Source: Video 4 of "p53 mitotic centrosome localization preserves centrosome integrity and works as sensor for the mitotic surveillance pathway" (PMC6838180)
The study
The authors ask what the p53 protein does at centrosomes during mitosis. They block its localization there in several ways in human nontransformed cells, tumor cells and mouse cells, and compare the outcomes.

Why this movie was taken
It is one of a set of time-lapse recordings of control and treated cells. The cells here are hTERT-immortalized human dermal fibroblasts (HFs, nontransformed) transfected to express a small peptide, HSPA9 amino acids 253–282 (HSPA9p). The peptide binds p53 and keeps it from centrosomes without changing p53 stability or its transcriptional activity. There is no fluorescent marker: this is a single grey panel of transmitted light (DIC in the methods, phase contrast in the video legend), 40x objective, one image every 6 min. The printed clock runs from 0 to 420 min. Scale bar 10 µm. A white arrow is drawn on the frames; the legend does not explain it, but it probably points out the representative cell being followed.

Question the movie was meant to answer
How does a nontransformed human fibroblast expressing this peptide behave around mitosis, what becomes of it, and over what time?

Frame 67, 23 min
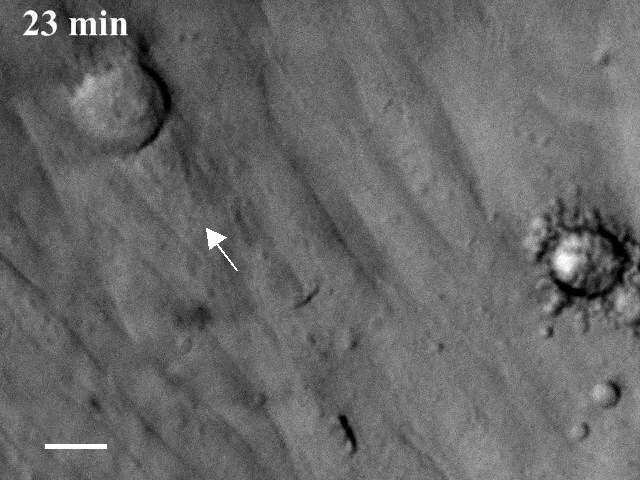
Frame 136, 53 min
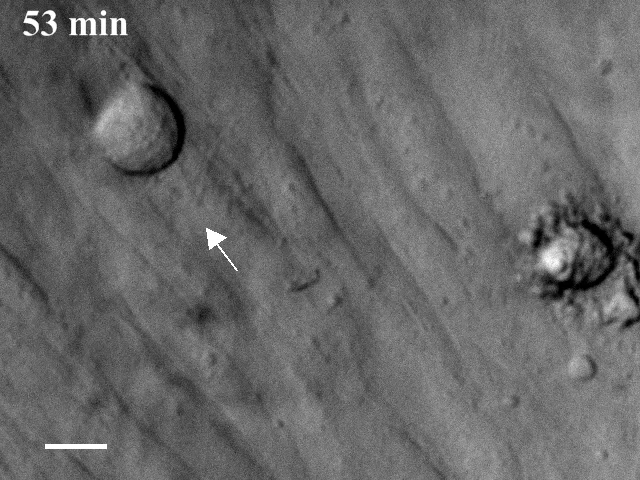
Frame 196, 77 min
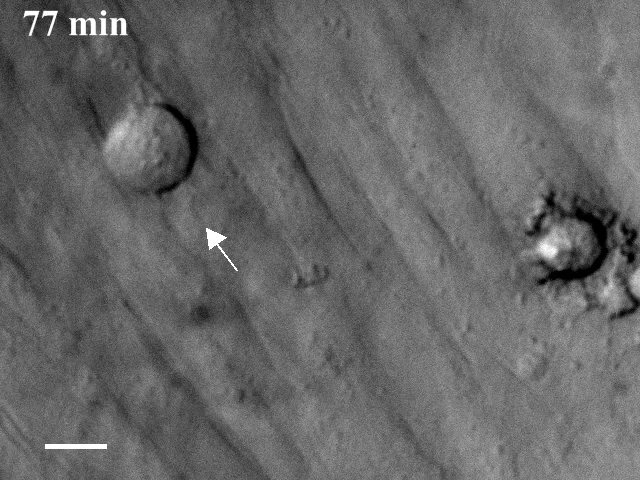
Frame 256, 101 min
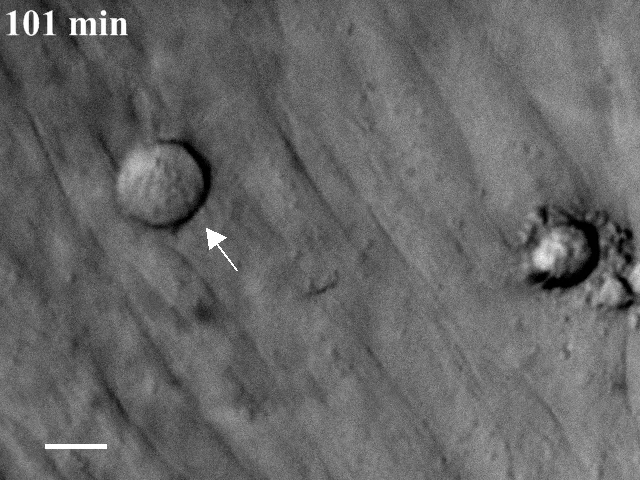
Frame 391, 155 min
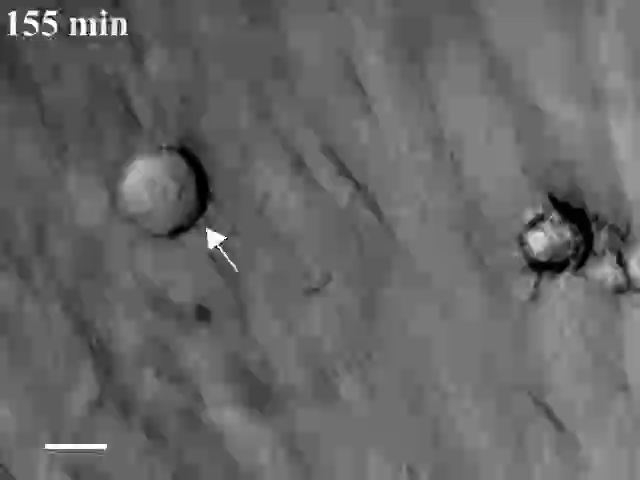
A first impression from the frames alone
About six hours smooth, round and undivided, then blebbing within about 12 min. Seen: the cell is a single sphere by 23 min, shows no furrow or respreading, and stays smooth to 372 min. Small knobs appear at 377 min, the edge is ragged by 384-389 min, and by 420 min the main body has shrunk to about 11 µm. Known: in other arrested cells, slow loss of Mcl-1 during mitosis can set a death threshold. Inference: this is a prolonged mitotic arrest ending in apoptosis without exit. If so, a p53-competent cell dies before the G1 arrest that usually follows long mitosis in nontransformed cells. Neither arrest nor death is proven, because no chromosome or death marker is present.

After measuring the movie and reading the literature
Rounded cell waits six hours, then blebs
One skin fibroblast carrying a peptide that keeps p53 off the centrosomes stays round without dividing for about six hours and then blebs and shrinks within minutes; the authors already describe and plot this as death from mitosis, and their own control cells occasionally show a similarly long wait before death.

The behaviour is real, in one cell. Neither mitosis nor apoptosis can be tested here: there is no chromosome, cyclin B or caspase marker, and two attempts to detect a metaphase plate failed on control cells with visible plates.

Video 4 contains 71 true acquisitions about 6 min apart, none missing. The arrowed fibroblast is already rounding at 0 min, with a second lump that flattens by about 18 min, and is a single sphere by 24-30 min. It shows no furrow and no respreading to 372 min, although small knobs and fibres appear at its lower edge from about 216 min. Between 372 and 377 min the interior turns coarse: texture relative to background goes from 1.24+/-0.11 to 1.61, then 1.9 and 2.1. The rim is ragged by 384-389 min. Sustained shrinkage, from 15.5 to about 13 um, is clear only at 414-420 min. The round phase lasts about 350 min; the onset of blebbing takes one to two acquisitions.

The best reading is mitotic arrest ending in apoptosis-like death (about 70%). One neighbour in the field rounds, becomes two bodies and flattens within about 75 min. Of five other movies opened, none has a six-hour wait; one, p53-depleted fibroblasts in Video 2, has the same ending after about two hours. A sick cell that never entered mitosis, or exit without respreading, remains possible. Mcl-1 loss is a plausible timer from other cells, untested here.

It is not new. The Video 4 legend says the cell enters mitosis and dies in about 7 hrs, Fig. 5c plots an HSPA9p death near 390 min that is probably this cell, and the text links death partly to mitotic delay. Outside this paper, primary human fibroblasts held in mitosis by drugs slip in 60-80% of cases, which leaves room for a minority that die.

A caution comes from the same figure. HSPA9p and empty-vector medians are both 30 min, most HSPA9p deaths fall before about 220 min, and about 2 of 70 empty-vector cells have dark bars beyond 300 min, against about 2 of 63 with the peptide (read by eye). So the movie's very long wait is an unusual case and is not shown to depend on the peptide; what separates the groups in the plot is earlier deaths. Fig. 3 adds that the peptide only partly removes p53 from centrosomes, so the state of this particular cell is unknown. Recording stops about 43 min after blebbing begins, so irreversible death is likely but not proven.

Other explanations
1. Rounded, sick interphase cell that never entered mitosis: about 13%. For: already round at 0 min, odd lump, no visible plate, dead cells nearby. Against: rounding completes quickly into a sphere with retraction fibres, as in dividing neighbours.
2. Failed division before or early in the movie, or slippage without respreading, then death: about 12%. For: two-lobed shape at 0-12 min; a re-formed nucleus could go unseen. Against: no respreading; the lump looks like flat granular cytoplasm rather than a round daughter.
3. Non-lethal blebbing: about 5%. Against: shrinkage and no recovery by 420 min. The movie ends about 43 min after onset, so irreversibility is not proven.
Independent of these: light or transfection damage as the cause instead of the peptide cannot be separated in one cell, and the long control deaths in the plot favour a background fate. 
Splicing, dropped frames or compression as the source: excluded.

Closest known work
Nearest: PMC6838180 (source, opened): the same cell, the same claim and the per-cell fate plot; nothing of the fate is left as new.
PMC9520339 (opened, passages): primary human fibroblasts arrested by microtubule drugs mostly slip (60-80%); Bcl-2-family inhibitors make them die in mitosis. Same fate in a normal fibroblast; differs in drug arrest and in having caspase and membrane-potential markers.
PMC6120658 (opened, passages): slow Mcl-1 loss as apoptotic timer, RPE-1 fates after arrest of at least 6 h; differs in cell type and cause of arrest.
PMC5573351 (opened, passages): DDX3 loss lowers p53 Ser15 phosphorylation and p53 at centrosomes, with mitosis over 120 min and death rising 9 to 35% in live HCT116 cells; differs in protein and tumour cells.
PMC4868679, PMC4946878, PMC2834648: search abstracts only, not opened.
Left as new: at most the abruptness of the change in one unmarked cell.

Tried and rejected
Circle fit to the dark rim failed before 60 min. Edge roughness at 90-200 min rejected because of the drawn arrow. Two plate detectors rejected because visible plates in control movies did not score above this cell; hand-placed control centres are a further weakness. 'Representative' timing rejected: the HSPA9p median is 30 min. A five-hour-plus wait as a peptide effect rejected as unsupported: about 2 of 63 against about 2 of 70.

